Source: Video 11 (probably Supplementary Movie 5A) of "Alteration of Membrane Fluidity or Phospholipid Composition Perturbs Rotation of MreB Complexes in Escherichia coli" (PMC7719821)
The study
The authors ask whether membrane phospholipid composition and membrane fluidity matter for the Rod complex, the peptidoglycan-synthesising machinery of the rod-shaped bacterium Escherichia coli. They image the bacterial actin MreB, and its partner RodZ, in live cells.

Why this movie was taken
FabA is needed to make unsaturated fatty acids, which influence membrane fluidity. In strain RU1504, fabA expression is controlled by arabinose, so cells grown with arabinose make FabA and cells grown without it are depleted. The strain carries MreB-mCherry and sfGFP-RodZ; the magenta signal here is most likely MreB-mCherry. File order points to the FabA strain, but the file does not say whether arabinose was present (perhaps with, by the paper's usual order). Single panel, live cells, probably on an M9 agarose pad. The printed clock runs from 00:00 to 02:00 (read as min:s) over 13 frames, about 10 s apart. The scale bar is unlabelled.

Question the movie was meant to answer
How is the MreB signal distributed in these cells, and does it move over two minutes, and if so how?

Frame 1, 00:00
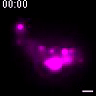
In a growing E. coli cell, MreB polymerises into short filaments on the inner face of the cytoplasmic membrane, where RodZ links them to the Rod complex's peptidoglycan synthases, RodA and PBP2. In healthy rods, other work shows many small MreB patches along the cylindrical wall, but only about a third of those tracked circle the cell; others diffuse or stay confined (PMC5467245). Wall synthesis drives the circling patches, at roughly 10–40 nm/s (PMC7089770). MreB grips the lipid directly through an amphipathic helix (PMC3163269), so membrane fluidity could affect both its placement and its movement. FabA introduces the double bond that yields unsaturated fatty acids; depleting it should stiffen the membrane, and the experiment asks whether MreB then still assembles and moves.

Here MreB, assuming this is the MreB-mCherry signal, is very unevenly distributed. Most of it sits in one large, saturated mass with a smaller bright cluster against it, and a few weak foci lie alongside. One compact focus stands well apart, joined to the rest by a faint haze that contains another very weak focus. That differs from evenly spaced patches along a rod. The mass could be an MreB aggregate or many overlapping patches, and saturation hides which. Cell outlines are not resolved, so I cannot assign foci to cells or poles, nor infer FabA status. Whether any of it moves needs later frames.

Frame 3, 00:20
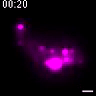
The MreB assemblies stay anchored over these 20 seconds. The isolated focus, the weak foci and the large mass all keep their places and spacing, with no displacement of one relative to another. At the average near 17 nm/s measured for moving E. coli patches (PMC7089770), a patch would travel about 0.3 µm in this time, probably enough to notice if the bar is about 1 µm. That favours MreB held in stable clusters, though single moving filaments could be hidden inside the saturated mass or too faint to detect. Confined patches also occur in healthy cells, so stillness alone does not show that wall synthesis has stopped.

The haze and weaker foci dim, and the cluster beside the mass now separates more clearly into two foci as the signal between them fades. Because the fading is widespread, about a sixth of the visible signal, and nothing brightens in exchange, mCherry bleaching is likelier than MreB filaments disassembling or subunits relocating. Twenty seconds is too short to rule out slow movement, and a stationary signal does not itself reveal whether FabA is present.

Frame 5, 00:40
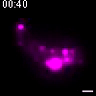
The MreB assemblies still hold their positions: the large mass, the paired foci beside it, the weak foci and the isolated focus keep their arrangement. By 40 seconds, a patch at the average E. coli speed would have travelled about 0.7 µm, much of a cell's visible face if the bar is 1 µm, so these particular clusters do not behave like circling Rod complexes. They could still belong to the confined class of patches found in healthy cells, and small mobile filaments could drive synthesis unseen beneath them.

The fading continues more slowly and remains widespread. Both weak foci lose a little over a tenth of their brightness, the paired foci about a twentieth, and the haze dims with them, while the isolated focus holds. No focus gains what the others lose, so bleaching explains the change without MreB moving between clusters. The large mass keeps its outline while its saturated core contracts, and saturation would hide any internal turnover.

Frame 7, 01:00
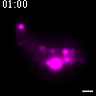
The MreB clusters remain fixed for a full minute: the large mass, the paired foci, the weak foci and the isolated focus keep their arrangement at every 10 s step. A patch at the average E. coli speed would by now have gone about 1 µm, around a third of the circumference, so slow but normal circling does not explain these clusters. They may be aggregates, stalled filament bundles, or large examples of the confined patches that healthy cells also carry, which become commoner in poor medium (PMC5467245). A cell that has stopped building wall would look the same, so this does not single out a stiffened membrane, and FabA status stays unknown.

Both weak foci, the paired foci and the isolated focus each dim by about a tenth or less, along with the haze. No new focus appears as others fade, so bleaching remains the simplest reading. Dim mobile filaments within the haze would still be missed.

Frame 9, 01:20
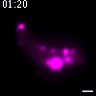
The MreB assemblies stay locked in place for another 20 seconds: the large mass, the paired foci, the weak foci and the isolated focus keep their spacing, and they share a slight offset in the same direction, as slow stage or cell drift would give. Immobility does not show how MreB is held. Clusters bound to the membrane could be stalled, but a dense aggregate wedged at a pole or against the nucleoid would also sit still, as misfolded protein does in other E. coli work. RodZ co-localisation would help separate these, and a bleach-recovery test would show whether subunits still exchange within a fixed cluster.

The weak focus toward the isolated one dims by about a tenth and the other foci by around a twentieth. That weak focus sits on haze that is itself fading by a similar fraction, so its larger loss is poor evidence for MreB leaving it. Bleaching remains the likelier cause.

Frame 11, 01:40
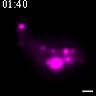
The MreB assemblies remain immobile, and the record is now long enough to put a rough ceiling on their speed. If the bar is 1 µm, the foci have all shifted about 0.1–0.2 µm in 100 s, or 1–2 nm/s, well below the 10–40 nm/s known for moving Rod complexes in growing cells. Even that is shared by the isolated focus, the weak foci and the mass, so it is probably cell or stage drift; relative to one another they have moved less than about 0.1 µm. A stream of moving patches passing the same spots is also unlikely, since no focus splits, leaves or arrives.

The weak foci, the paired foci and the isolated focus all lose roughly a twentieth to a tenth of their brightness, consistent with slow bleaching. Stalled bundles, inert aggregates and confined patches remain indistinguishable.

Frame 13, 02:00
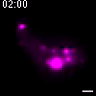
MreB ends the two minutes where it began, in fixed assemblies. The large mass, paired foci, weak foci and isolated focus keep their spacing through the last 20 seconds, and their slight offset is again shared, as drift would give. If the bar is 1 µm, the whole group has drifted at under about 2 nm/s, and no cluster has moved relative to the others at more than about 1 nm/s, far under the speed of active Rod-complex patches.

All the foci dim further, the weak ones most, and the saturated core of the mass contracts again, without MreB signal appearing elsewhere, so bleaching is still the likeliest cause.

These visible clusters therefore show no directed movement. Stalled polymer bundles, inert aggregates or confined patches would all fit, and dim mobile filaments could be missed. In other work, depleting unsaturated fatty acids left E. coli MreB largely membrane-bound and filamentous (PMC8886542), while a less fluid membrane slowed MreB in Bacillus without stopping it (PMC7360373), so complete arrest would not follow automatically from FabA loss. Linking the stillness to membrane fluidity needs the arabinose condition, cell outlines and the matched control; this movie alone cannot show it.

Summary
In growing E. coli, other work shows MreB filaments binding the inner membrane through an amphipathic helix (PMC3163269) and joining the peptidoglycan synthases via RodZ. Only about a third of MreB patches are carried around the circumference by wall synthesis, at roughly 10–40 nm/s; the rest diffuse or stay confined (PMC5467245, PMC7089770). FabA supplies unsaturated fatty acids, so its depletion could affect MreB's membrane binding and movement.

At 00:00, the signal, most likely MreB-mCherry, was concentrated in one saturated mass with paired bright foci beside it, weak foci nearby and one isolated focus. By 00:40 the haze and weak foci had dimmed and the paired foci were more distinct. Through 01:00 and 01:40 the same assemblies persisted in the same arrangement. By 02:00 the whole group had shifted the same way by 0.1–0.2 bar lengths, gradually, which suggests drift. The visible signal had fallen by nearly half, fastest in the first 20 s, and the mass's saturated core had shrunk by more than half. Fading without brightening elsewhere is best explained by bleaching. MreB exchange within the clusters remains untested.

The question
Partly answered. The visible MreB signal is clustered and uneven rather than spread as patches along a recognisable rod, as 00:00 shows best. Comparing 00:00, 01:00 and 02:00, the clusters do not move relative to one another. Assuming a 1 µm bar, the shared shift is under about 2 nm/s and any relative movement under about 1 nm/s, far below directed Rod-complex motion. Once the shared drift is removed the pattern at 02:00 almost matches that at 00:00 (correlation 0.95). In two other movies of the study whose conditions are also unlabelled, the pattern rearranges over two minutes (0.5 in Video 9; 0.24 in Video 12, which also bleaches heavily). Video 10 is as still as this one. A mobile focus about as bright as the weak foci should have been noticed crossing the haze; one a quarter as bright, or any motion inside the saturated mass, could be missed. Because healthy cells also hold confined patches, and cell outlines and arabinose status are unknown, the movie cannot assign MreB to poles or sidewalls, or attribute its immobility to membrane fluidity.

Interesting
The MreB mass spans roughly 1.5 by 1 bar lengths, about a cell's width if the bar is 1 µm. It may be an aggregate, or a dead or upright cell filled with signal or autofluorescence. Low confidence; phase contrast, a viability dye and an unlabelled strain would test this.

Faint signal forms a bent band from the isolated focus toward the mass throughout, with a very weak focus within it about 1.5 bar lengths from the isolated one. It could be diffuse MreB outlining a curved cell, or blur from two touching cells. Low confidence; a membrane dye would reveal the outlines, and deconvolved z-stacks would separate cell signal from blur.

The paired foci stay about 0.7 bar apart throughout. They could be MreB bundles on opposite walls of one cell, or neighbours on one wall. I am confident of the stable spacing, but not of the geometry, given compression. Super-resolution imaging with a membrane marker would locate them, and the sfGFP-RodZ channel would show whether RodZ is present there.

